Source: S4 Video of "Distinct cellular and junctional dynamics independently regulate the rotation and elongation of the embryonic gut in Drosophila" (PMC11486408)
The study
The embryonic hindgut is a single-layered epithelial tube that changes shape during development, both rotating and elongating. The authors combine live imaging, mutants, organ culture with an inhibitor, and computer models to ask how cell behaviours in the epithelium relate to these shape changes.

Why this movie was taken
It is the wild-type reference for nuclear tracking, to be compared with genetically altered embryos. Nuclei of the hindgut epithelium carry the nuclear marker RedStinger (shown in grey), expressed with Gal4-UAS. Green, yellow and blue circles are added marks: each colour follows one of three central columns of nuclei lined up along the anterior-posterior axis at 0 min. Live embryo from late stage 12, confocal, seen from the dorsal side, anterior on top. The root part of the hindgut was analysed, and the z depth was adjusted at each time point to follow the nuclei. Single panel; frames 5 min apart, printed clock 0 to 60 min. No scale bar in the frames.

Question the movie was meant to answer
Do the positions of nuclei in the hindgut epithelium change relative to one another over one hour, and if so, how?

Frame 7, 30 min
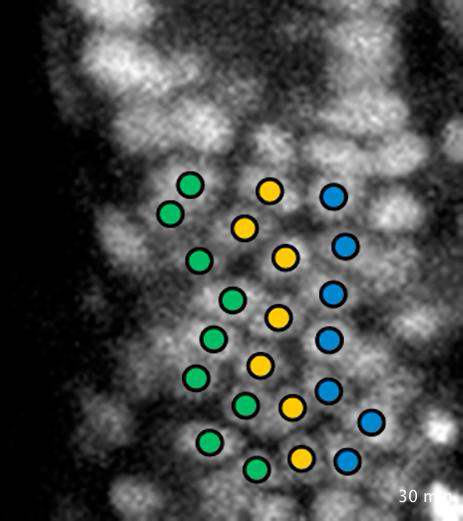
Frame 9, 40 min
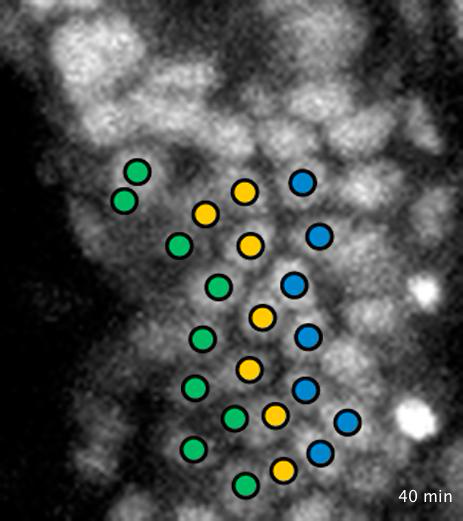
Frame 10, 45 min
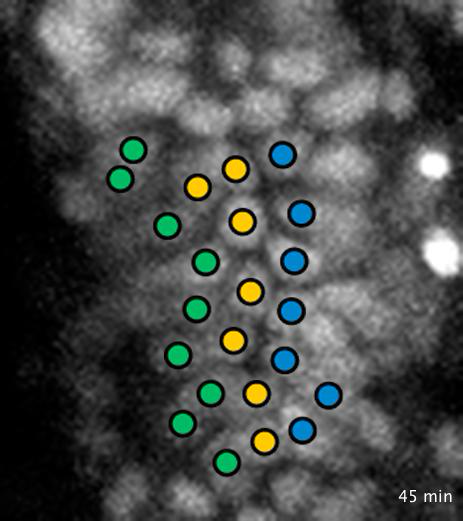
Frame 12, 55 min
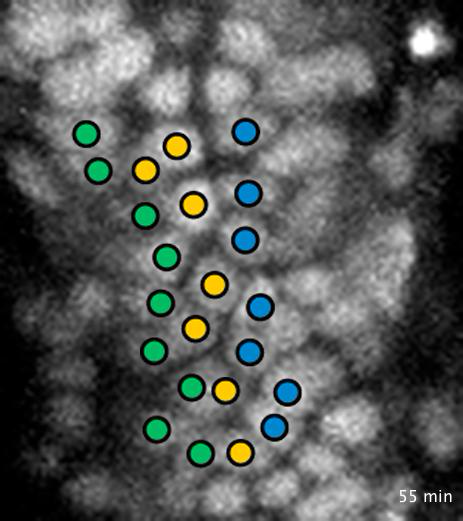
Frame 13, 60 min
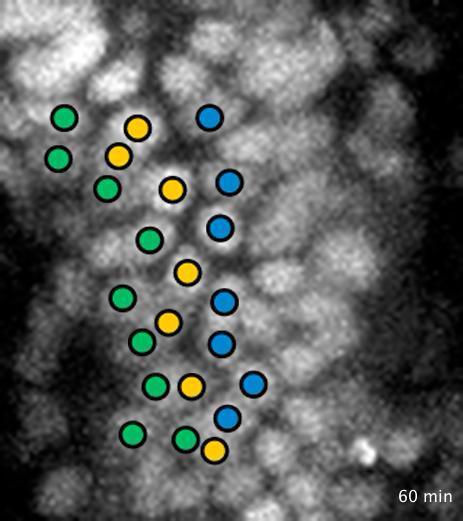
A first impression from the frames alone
A flank nucleus may be wedging between the first two right-column cells. The gap between these two nuclei grows almost steadily, by roughly 60% over the hour by eye, whereas most other gaps fluctuate. From about 25 min an untracked flank nucleus lies opposite the gap. At 50-55 min it looks elongated, with its medial tip pointing between the two nuclei. This is the most concrete candidate in the movie for side-on intercalation lengthening a column. The identity of the flank nucleus between frames is inferred, and a side-wall nucleus tilting into the focal plane could look the same.

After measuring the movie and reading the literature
A side nucleus approaches a widening cell gap
In a lengthening fly hindgut, two neighbouring nuclei move apart by about 60% in an hour and one nucleus from the side comes to lie at the gap, which resembles the cell insertion already reported for this tissue but cannot be proved from nuclei alone.

The two tests that would settle this cannot be run here: whether the two cells lose contact, and whether the side nucleus is one cell at one depth. The control that could be run did not set the event apart.

The hindgut is a one-cell-thick tube that lengthens while it twists. A cell slipping sideways between two cells of a lengthwise column would make that column longer. The first reader suspected one such insertion at the top of the right-hand column.

What was described is there, as one event. The first two blue nuclei separate from 42 to 67 px, about 3.2 to 5.1 um by my scale estimate. An untracked nucleus on the right faces their gap from frame 6, and its inner tip moves from about 40 px away to within 2-16 px of the line joining them in frames 11-13. It is most elongated at 50-55 min.

Its meaning is open. Five of 20 gaps in this embryo widen by 40% or more, and the best of 20 shuffled gaps is as steady in 59% of trials. The third blue gap widens by 44% while its flank object stays 37 px away. The Par-3 embryo has more widening gaps, 8 of 23, although the authors count intercalation in only 2.0% of its cells. Measured alike at every outer gap, without following identity, flank objects approach at 2 of 14 gaps here but also at 3 of 18 in the Rho-kinase-inhibited gut, where intercalation is 0.4%. That measure is noisy, but it gives no support. The neighbouring flank at the fourth gap does stay put until frame 12; at frame 13 bright signal reaches its line too.

Nor is pushing seen. About two thirds of the widening came while the tip was still over 30 px away. The frame match is weaker at the step where the tip jumps inward.

I still put an ordinary neighbour exchange first, at about 0.5, because it is common here and because no gap of 26 widens by 40% under the inhibitor. A nucleus tilting into a plane that was reset at each time point is close behind, at 0.35.

The source paper uses this embryo for sliding (Fig 1D) and counts intercalation elsewhere, 9.3% in wild type. The group's 2018 paper already defines and shows two touching cells of a column separated by an intervening cell, in 9.2% of wild-type cells. Nothing here goes firmly beyond that; the order, gap first and nucleus later, rests on one unproved case.

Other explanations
1. The two cells stretch or their nuclei shift while contact is kept, and a side-wall nucleus tilts or rolls into the plane, which was reset at each time point (Methods): about 0.35. For: the Par-3 and blue 3-4 counts above; side-wall nuclei point inwards from the start (S1 Fig); similar apparent approaches at 3/18 gaps in Y-27632. Against: the blue 4-5 flank does not advance through frame 12. 2. Different nuclei joined between frames, mainly at 10-11 or 12-13: about 0.12. 3. Drift or marking error: about 0.03; distances are relative, though circles were placed by hand by the authors.

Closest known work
Nearest: PMC5997448 (opened). Wild-type hindgut, same markers; two cells of a column in contact become separated by an intervening cell, 9.2% within 30 min (4.0% leftward, 4.8% rightward), shown with membranes in Figure 3-figure supplement 1 and said to contribute to elongation. Same proposed event; differs only in embryo and in having membranes. PMC11486408 (source, opened): same event, 9.3%. PMC4251826 (opened): circumferential neighbours intercalate and lengthen the Malpighian tubule; different organ. PMC11450824: seen only as a search listing, not opened. What is left as new: at most the order of events (gap first, nucleus later), from one unproved case.

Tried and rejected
Steadiness of the gap as evidence: rejected (59% of shuffles). Gap opening as a stand-in for intercalation: rejected (Par-3 8/23; blue 3-4). Approach of a flank object as a stand-in for intercalation: not supported (2/14 here, 3/18 Y-27632, no significant correlation in any of five movies). Tracked nuclei entering gaps: one case under strict criteria, in Myo1D; it misses the green nucleus seen at a green gap in Par-3, so it undercounts. Contact loss in S1: too coarse. S11, the ex vivo control matched to Y-27632, not opened (limit of five); Fig 5 gives its reported elongation and Table 2 its intercalation.

